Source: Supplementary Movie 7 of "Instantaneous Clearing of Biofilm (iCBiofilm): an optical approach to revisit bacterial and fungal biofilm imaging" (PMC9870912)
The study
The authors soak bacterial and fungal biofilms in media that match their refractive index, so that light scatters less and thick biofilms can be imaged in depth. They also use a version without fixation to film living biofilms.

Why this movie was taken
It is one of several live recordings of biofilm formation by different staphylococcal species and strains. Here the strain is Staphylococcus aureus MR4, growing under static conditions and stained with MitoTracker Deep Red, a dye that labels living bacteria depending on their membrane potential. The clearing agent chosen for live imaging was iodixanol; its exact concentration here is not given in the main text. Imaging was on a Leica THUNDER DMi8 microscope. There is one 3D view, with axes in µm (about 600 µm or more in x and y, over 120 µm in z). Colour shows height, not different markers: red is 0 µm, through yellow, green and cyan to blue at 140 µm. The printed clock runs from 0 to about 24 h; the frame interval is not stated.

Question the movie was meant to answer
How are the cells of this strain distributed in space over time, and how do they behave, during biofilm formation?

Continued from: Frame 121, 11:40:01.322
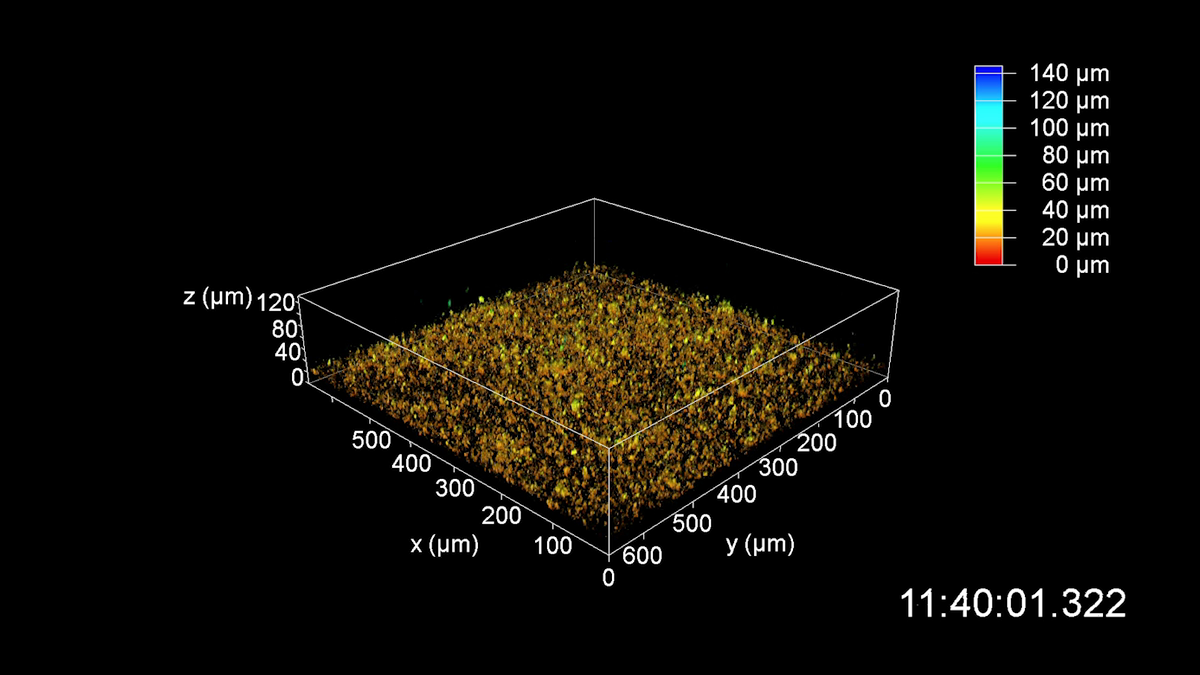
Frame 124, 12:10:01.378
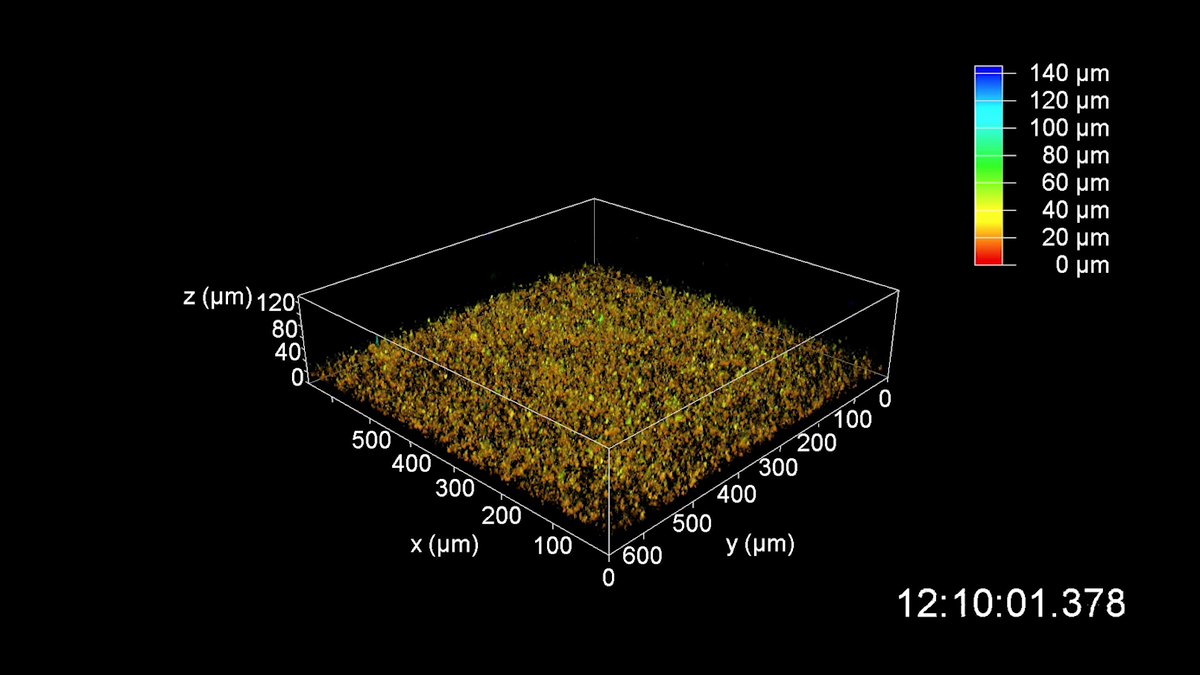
MR4 has become a nearly continuous carpet of living cells that is crowded but still unbound. From 11:40 to 12:10 the foci become finer and more evenly packed, the front corner keeps filling, and the larger bright clusters of 11:40 are already hard to pick out by 11:50. Hardly any of the fine pattern survives from one view to the next, so the visible cells are still being moved about, replaced or covered. Division probably supplies most of the new cells, with loose clusters breaking up or being buried among equally dense neighbours. Firmly attached cells could lie hidden beneath this mobile surface.

From 12:00 the upper cells read slightly higher, near 25–30 µm, while the front edges still show cells near 20 µm. That fits modest thickening better than a uniform focus shift, although crowded foci and axial blur could exaggerate it. No towers form.

Exchange with the liquid probably continues: several bodies at about 60–80 µm and one near the top of the stack appear at 12:00 and are gone from those places by 12:10, probably as drifting aggregates.

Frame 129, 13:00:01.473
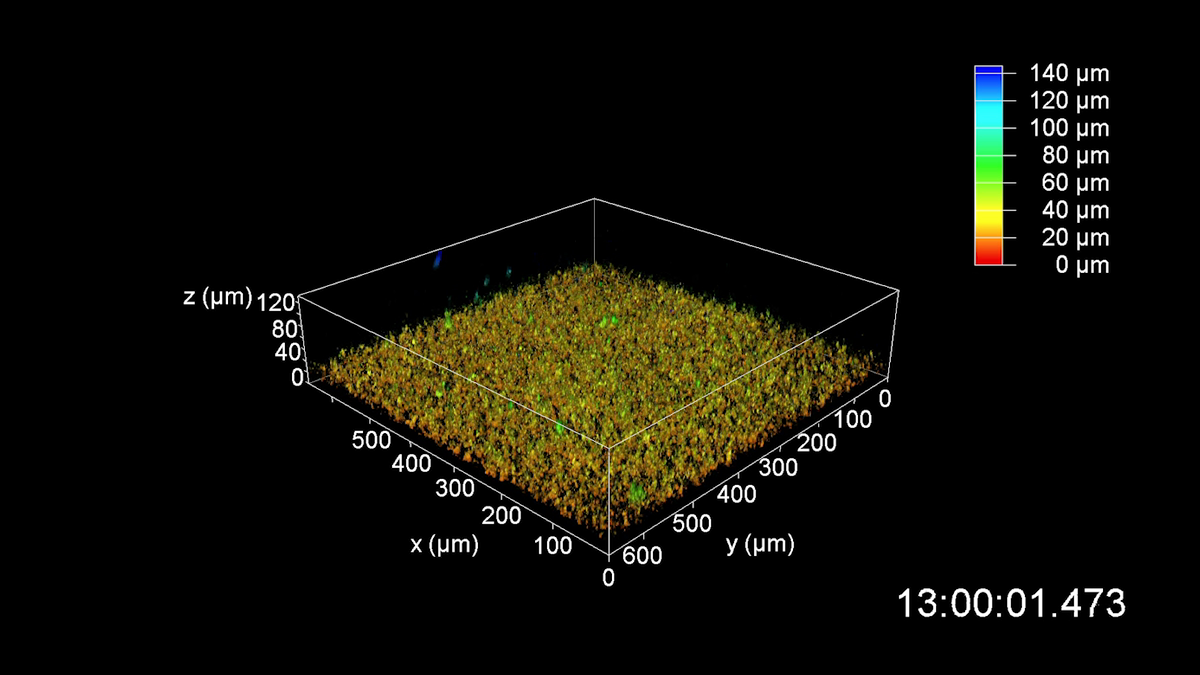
MR4 now adds height more than area: with the surface almost covered, new cells have few places left except on top of their neighbours. The carpet barely changes in height at 12:20, then from 12:30 to 13:00 its highest cells increasingly read about 40–45 µm while the exposed front edges still show cells near 20 µm. The thickening I placed at 12:00 is therefore clearer from 12:30. Division within the layer probably drives it, with settling contributing. The layer is not yet a fixed stack: most of its fine pattern still changes within ten minutes, although slightly more survives by 13:00. It rises quite evenly and forms no lasting mounds, and MitoTracker signal persists across it, so no large region has visibly lost its membrane potential.

Labelled bodies above the carpet also become more conspicuous, at about 60–70 µm and at 100–130 µm, including a large one near 125 µm at 12:40. None clearly holds its place for ten minutes, so even the loose cluster over the front corner at 13:00 is not yet evidence of a tower. These are probably suspended aggregates, perhaps from planktonic growth or shedding; their stretched shapes may reflect axial blur or movement during the scan.

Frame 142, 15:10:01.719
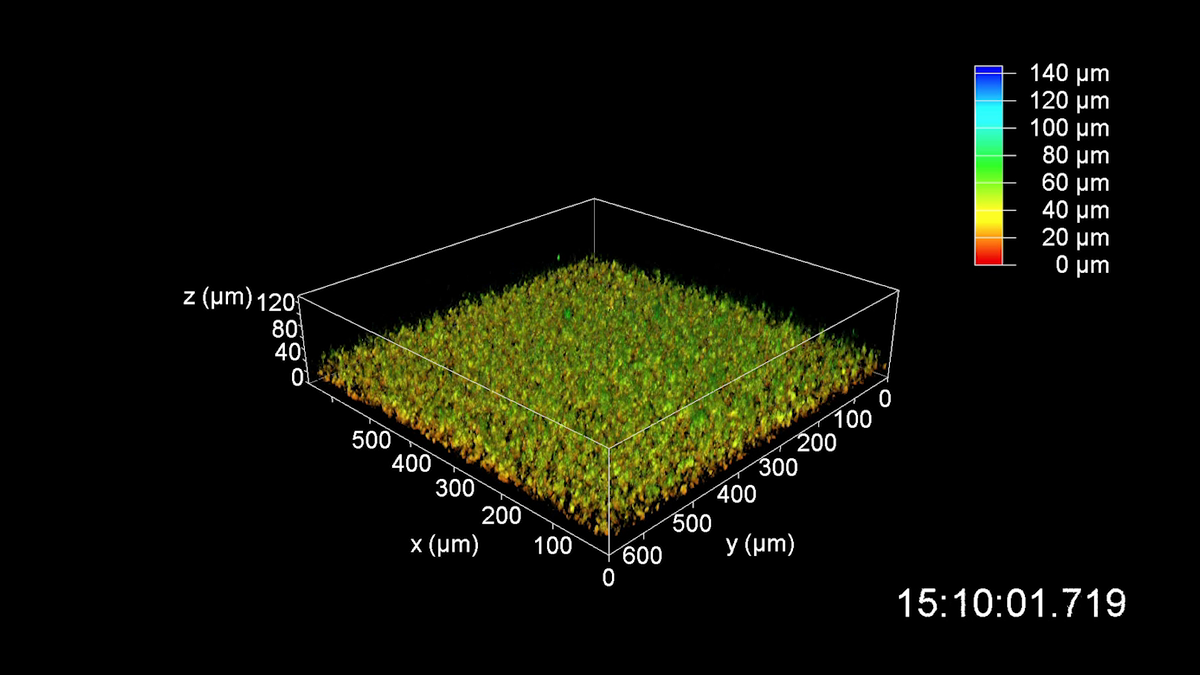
MR4 is now turning from a mobile carpet into a cohering sheet as it thickens. At the start of this interval most of the fine pattern is replaced every ten minutes; by about 15:00 roughly half of it carries over, and what carries over shifts together by a few micrometres per view, as if the upper cells creep or are lifted as one body. Crowding and unlabelled matrix probably begin to hold the cells.

The thickening is gradual: the upper cells go from about 40–45 µm to roughly 50–55 µm, while the exposed front edges still show cells near 20 µm, so the layer has gained depth rather than drifted in focus. Axial blur may exaggerate the gain. Four or more rich-medium doublings would fit into this interval, yet the layer less than doubles in depth and its displayed signal stops rising by about 14:00. Net growth has therefore probably slowed through nutrient or oxygen limitation, or shedding removes many new cells, although denser packing could hide some growth.

The loose cluster over the front corner is gone by 13:20, so it was no tower. Large aggregates spanning roughly 80–140 µm at 13:30 and 14:00 are each gone ten minutes later and leave no mound. Fewer bodies stand clear of the layer by 15:10.

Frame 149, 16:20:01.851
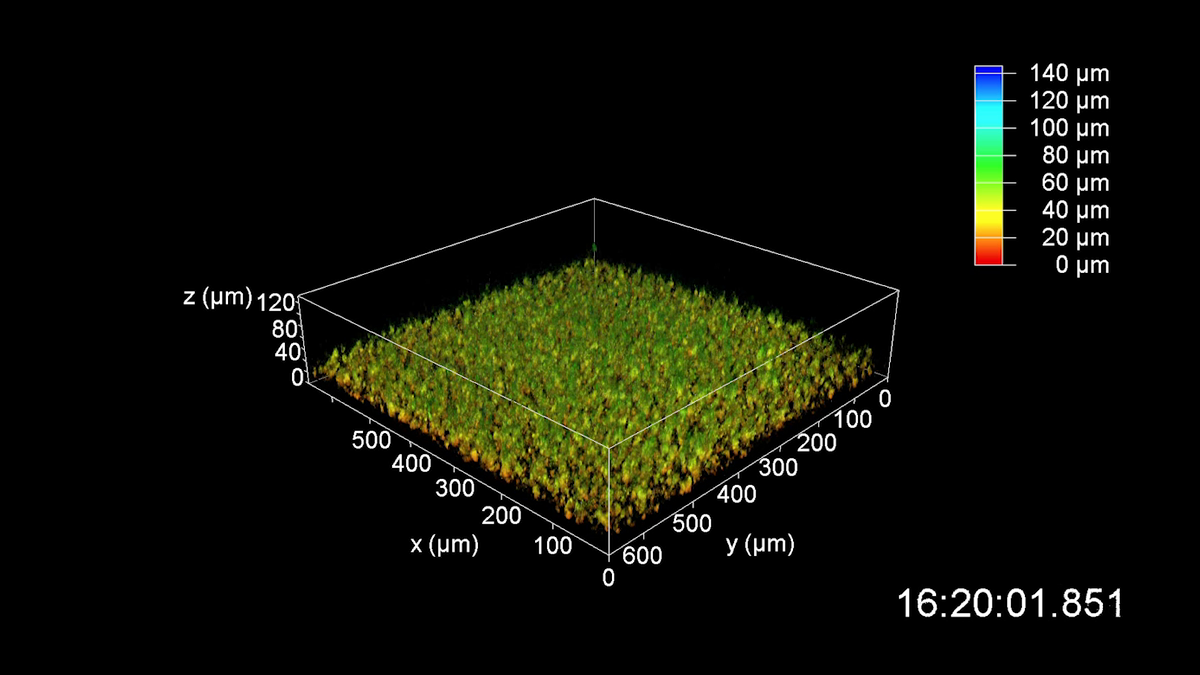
MR4 is still a single continuous sheet, but its growth is slowing, its cells are settling into fixed places and its lower cells are becoming patchy. The upper cells hold near 50–55 µm, while the lowest cells along the front edges remain near 20 µm. The sheet has therefore thickened little if at all, far less than free doubling over 70 minutes would allow. Its fine pattern is now recognisable from one view to the next, unlike at 11–13 h, so the cells are no longer freely exchanging neighbours.

From about 16:00 the labelled signal weakens, and dark gaps open among the lower cells at the front edges and side corners. Deep, crowded cells may be losing membrane potential as oxygen and nutrients run short, or some may be detaching. Dye depletion, bleaching or light loss through the denser layer could look the same, and MitoTracker alone cannot separate these.

Isolated bodies, including one near 130–140 µm at 15:30, are each gone from their places by the next view, so suspended aggregates probably still pass overhead, and no tower forms.

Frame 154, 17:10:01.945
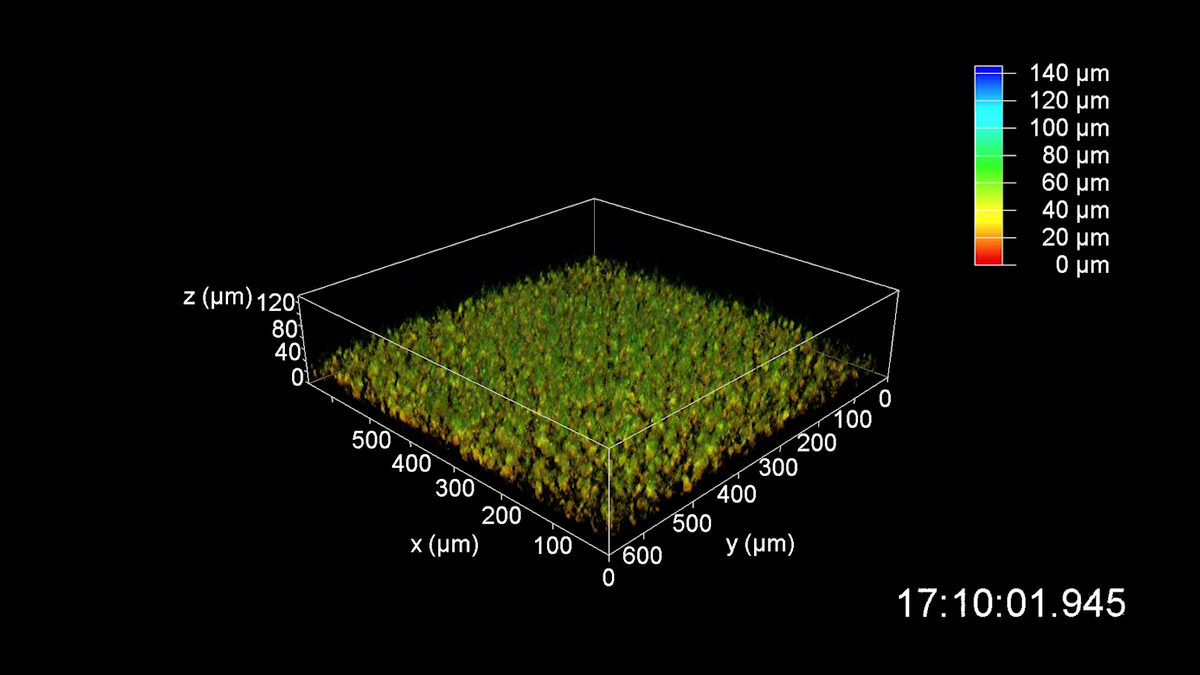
The MR4 sheet has stopped thickening measurably and is now losing labelled signal. From 16:20 to 17:10 its upper cells stay near 50–60 µm and the lowest near 20 µm, so division has probably slowed toward stationary phase or is balanced by loss.

The decline is gradual. Dark gaps widen between clumps along the front edges, and by 17:10 the upper surface also looks dimmer and more finely pitted. Oxygen shortage is a plausible cause: S. aureus can ferment, but without respiration it usually holds a lower membrane potential and would retain less dye. Detachment, dye depletion and bleaching remain possible.

I should qualify my emphasis on lower cells: the side corners, especially the right one, fade most, and since these are limits of the imaged field, weaker illumination there could push a general dimming below the display threshold.

The body above the back corner is gone by 16:30 and no conspicuous one replaces it, so I see no sign of large aggregates being shed.

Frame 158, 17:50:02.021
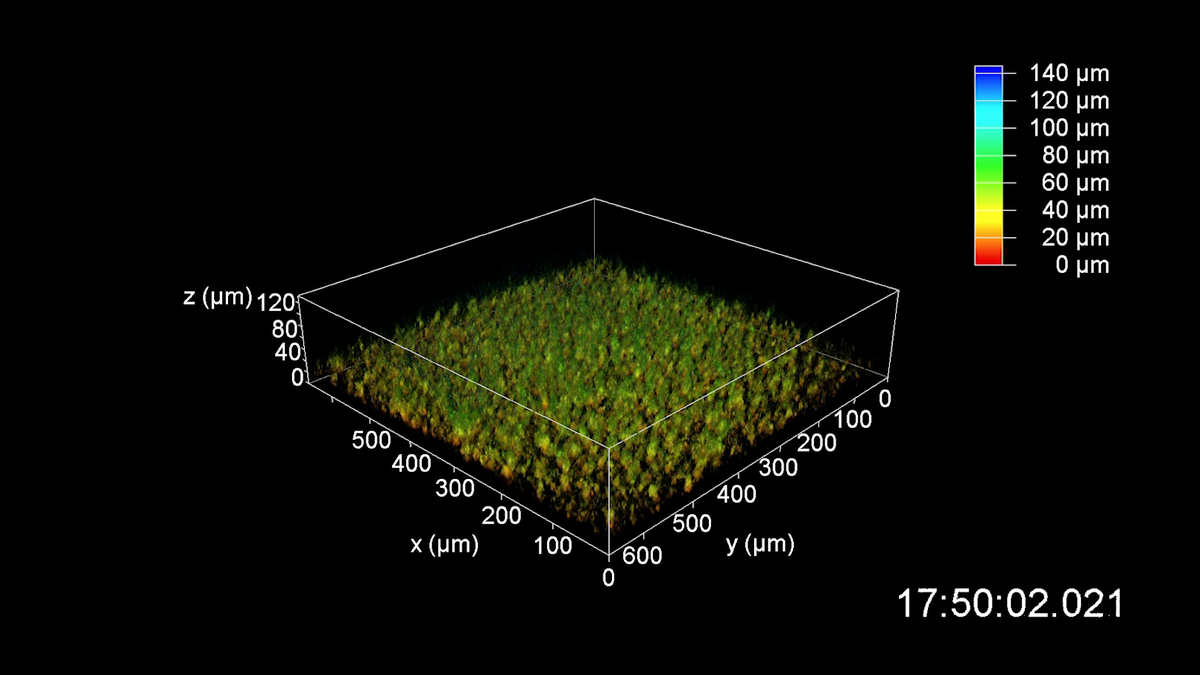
The MR4 sheet keeps losing labelled signal without thinning, and its cells remain held in place. From 17:10 to 17:50 its upper cells remain near 50–60 µm and its lowest near 20 µm, while the surface dims gradually and dark gaps widen, most clearly toward the side corners and along the front edges.

Several clumps along the front-left edge keep their positions throughout, unlike the clusters at 10–11 h, which turned over within ten minutes. Crowding and matrix probably restrain these cells, though the matrix is unlabelled. In other S. aureus, impaired respiration makes some cells lyse, and the DNA they release strengthens the biofilm (PMC5380435), so oxygen shortage could link the slowing, the fading and the locking; nothing here tests that. Persistence makes wholesale detachment less likely; cells losing membrane potential in place, as in energy-limited stationary phase, fit better. Dye depletion could also fit. Bleaching alone fits less easily, because most founder clumps kept their signal through the first eight hours of scanning. The fading does not establish cell death.

A faint fringe at roughly 60–80 µm along the back-left margin varies between views. It may be sparse suspended cells or axial blur, and I would not read it as renewed upward growth.

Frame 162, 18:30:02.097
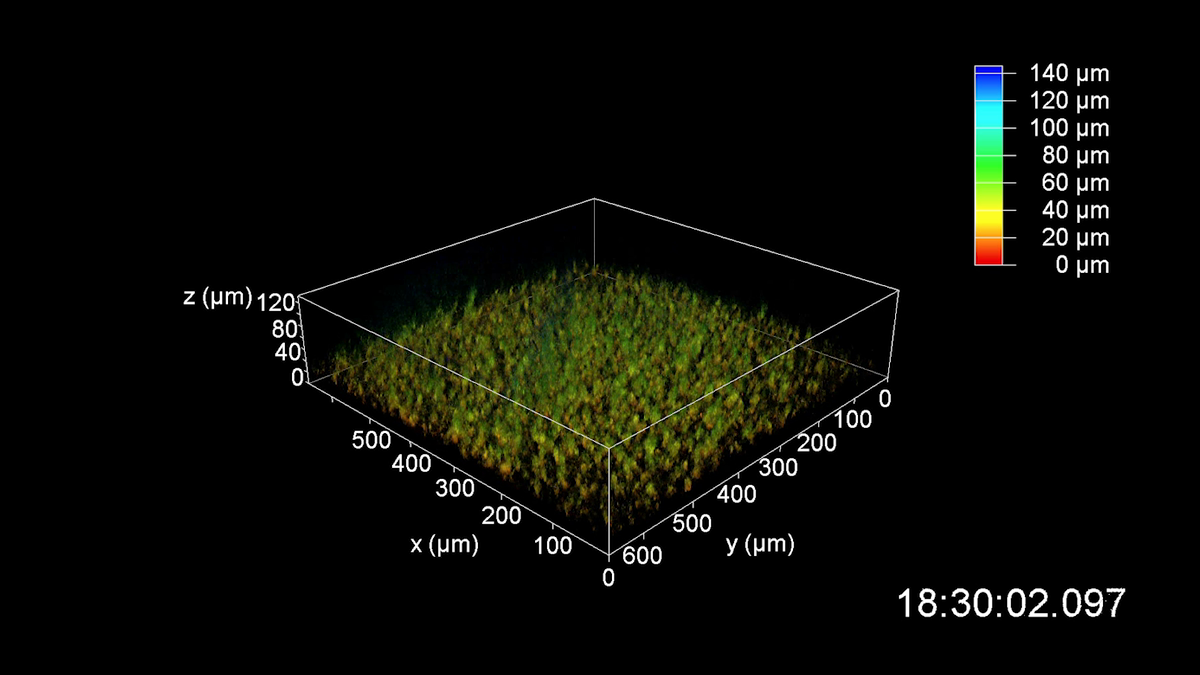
The MR4 sheet is still fading in place, but labelled material now rises above its back-left margin, possibly because cells are being lifted or shed there. A diffuse veil appears by 18:00, reaches roughly 120–140 µm at 18:10 and is much weaker by 18:20. A thin upright strand then stands in about the same place at 18:20 and 18:30, while another faint haze lies over the left-centre of the sheet at 18:30. The veil's height and rapid change make simple axial blur of the sheet, which I offered for the earlier fringe, less likely. A suspended cloud drifting in from outside the field, or glare from a large aggregate there, would also fit, and growth is too slow to explain it.

Below, several front clumps keep their positions as they dim, so much of the sheet remains held. Toward the back and left, the surface reads slightly lower and more pitted by 18:30, perhaps through loss of upper cells or of their dye signal.

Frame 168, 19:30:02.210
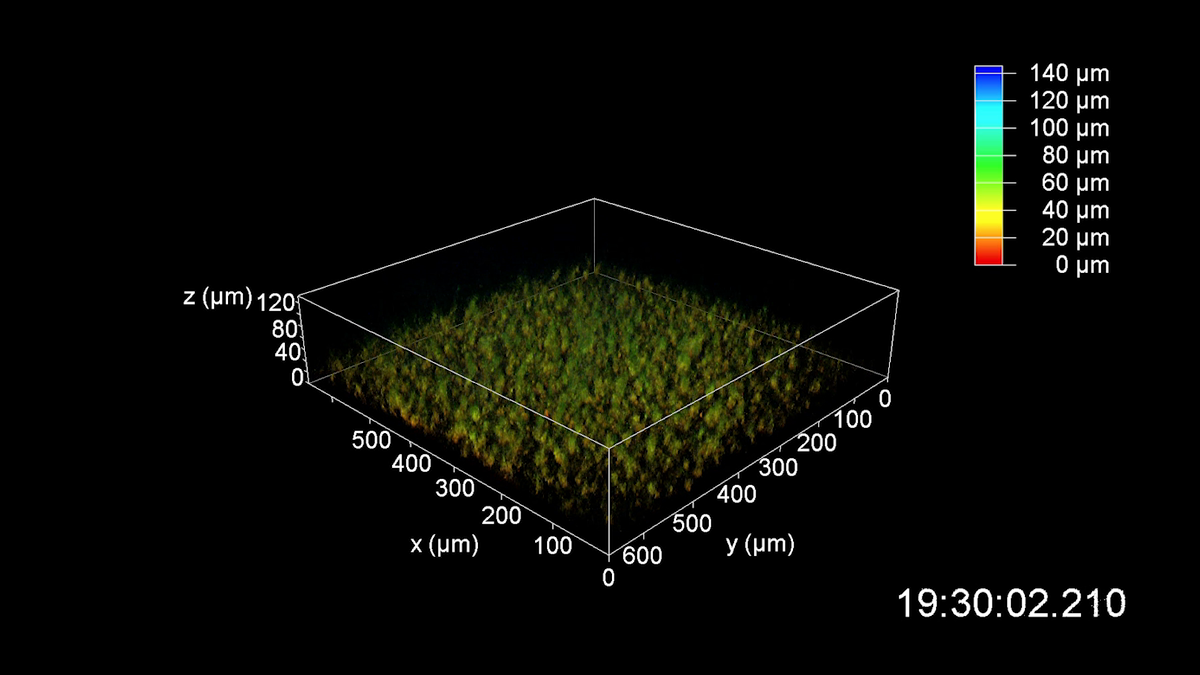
The MR4 sheet stays in place as its membrane-potential signal keeps fading, with no visible regrowth. The dimming is gradual from 18:30 to 19:30 and reaches both the upper surface and the lower cells, while the top stays near 50–60 µm and the lowest visible cells near 20 µm. Many clumps toward the front remain recognisable between views, so loss of dye signal within a held layer still fits better than bulk detachment. Respiration and division have probably fallen as oxygen and nutrients run low, but bleaching or dye loss would also be gradual and widespread.

Material above the sheet is also subsiding. The left-centre haze weakens at 18:40, returns at 18:50 and is no longer distinct from 19:00, while the back-left fringe fades. No obvious crater remains beneath the haze, which weakens my suggestion that cells were being lifted or shed and favours a sparse suspended cloud or an optical contribution. Fine-scale loss could still go unseen.

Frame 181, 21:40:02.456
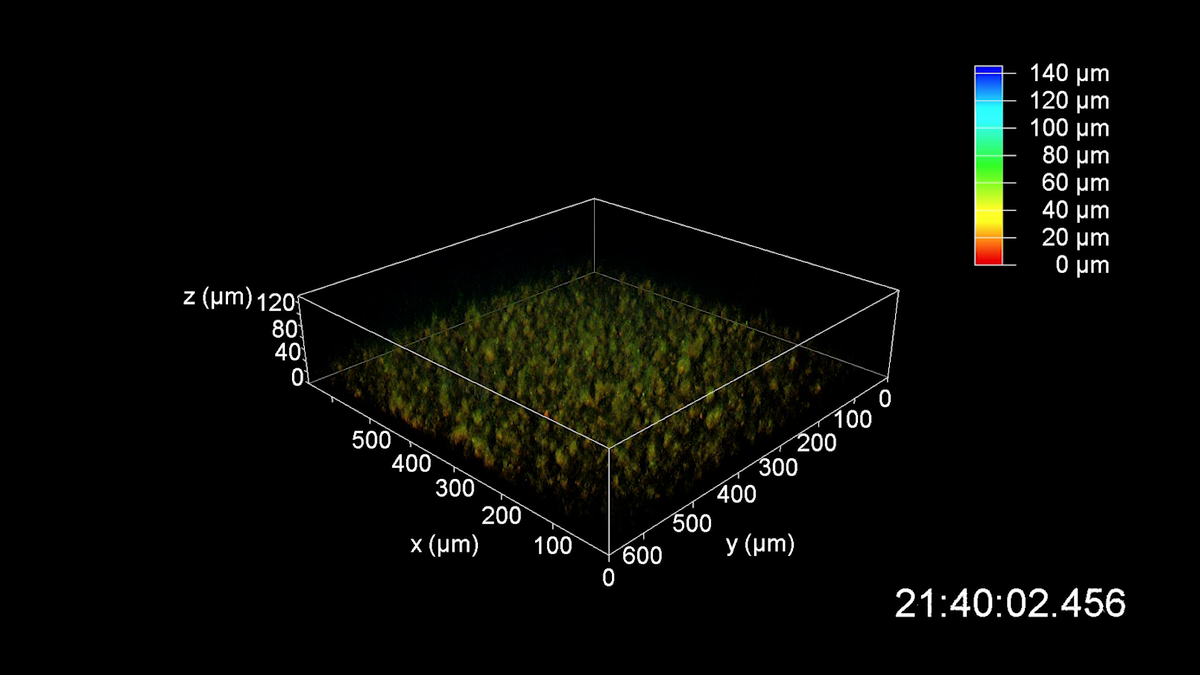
The MR4 sheet is now almost static: its cells stay packed in the same arrangement while their MitoTracker signal drains away slowly. The dimming from 19:30 to 21:40 is gradual, with no sudden step, and many clumps in the centre and front can be matched between views. A living sheet that was still dividing or reshuffling should have changed this pattern over two hours, so the cells are probably close to stationary phase, with crowding and unlabelled matrix holding them. The highest signal, near 50–60 µm over the centre, becomes sparser by 21:40, more simply through fading than through loss of a layer, because the clumps beneath keep their places.

One small, low-lying focus toward the front stands out increasingly as its neighbours fade and is clear by 21:10. It lies exactly where the large central founder clump sat through the first eight hours, and at the same height, about 16 µm. It is therefore probably that founder, still fixed to the substrate beneath the sheet and showing through again, rather than a newly energised cluster. Since it never visibly grew, it may be dormant cells or trapped dye. Energy limitation, bleaching and dye loss remain unresolved for the rest, and dim cells need not be dead.

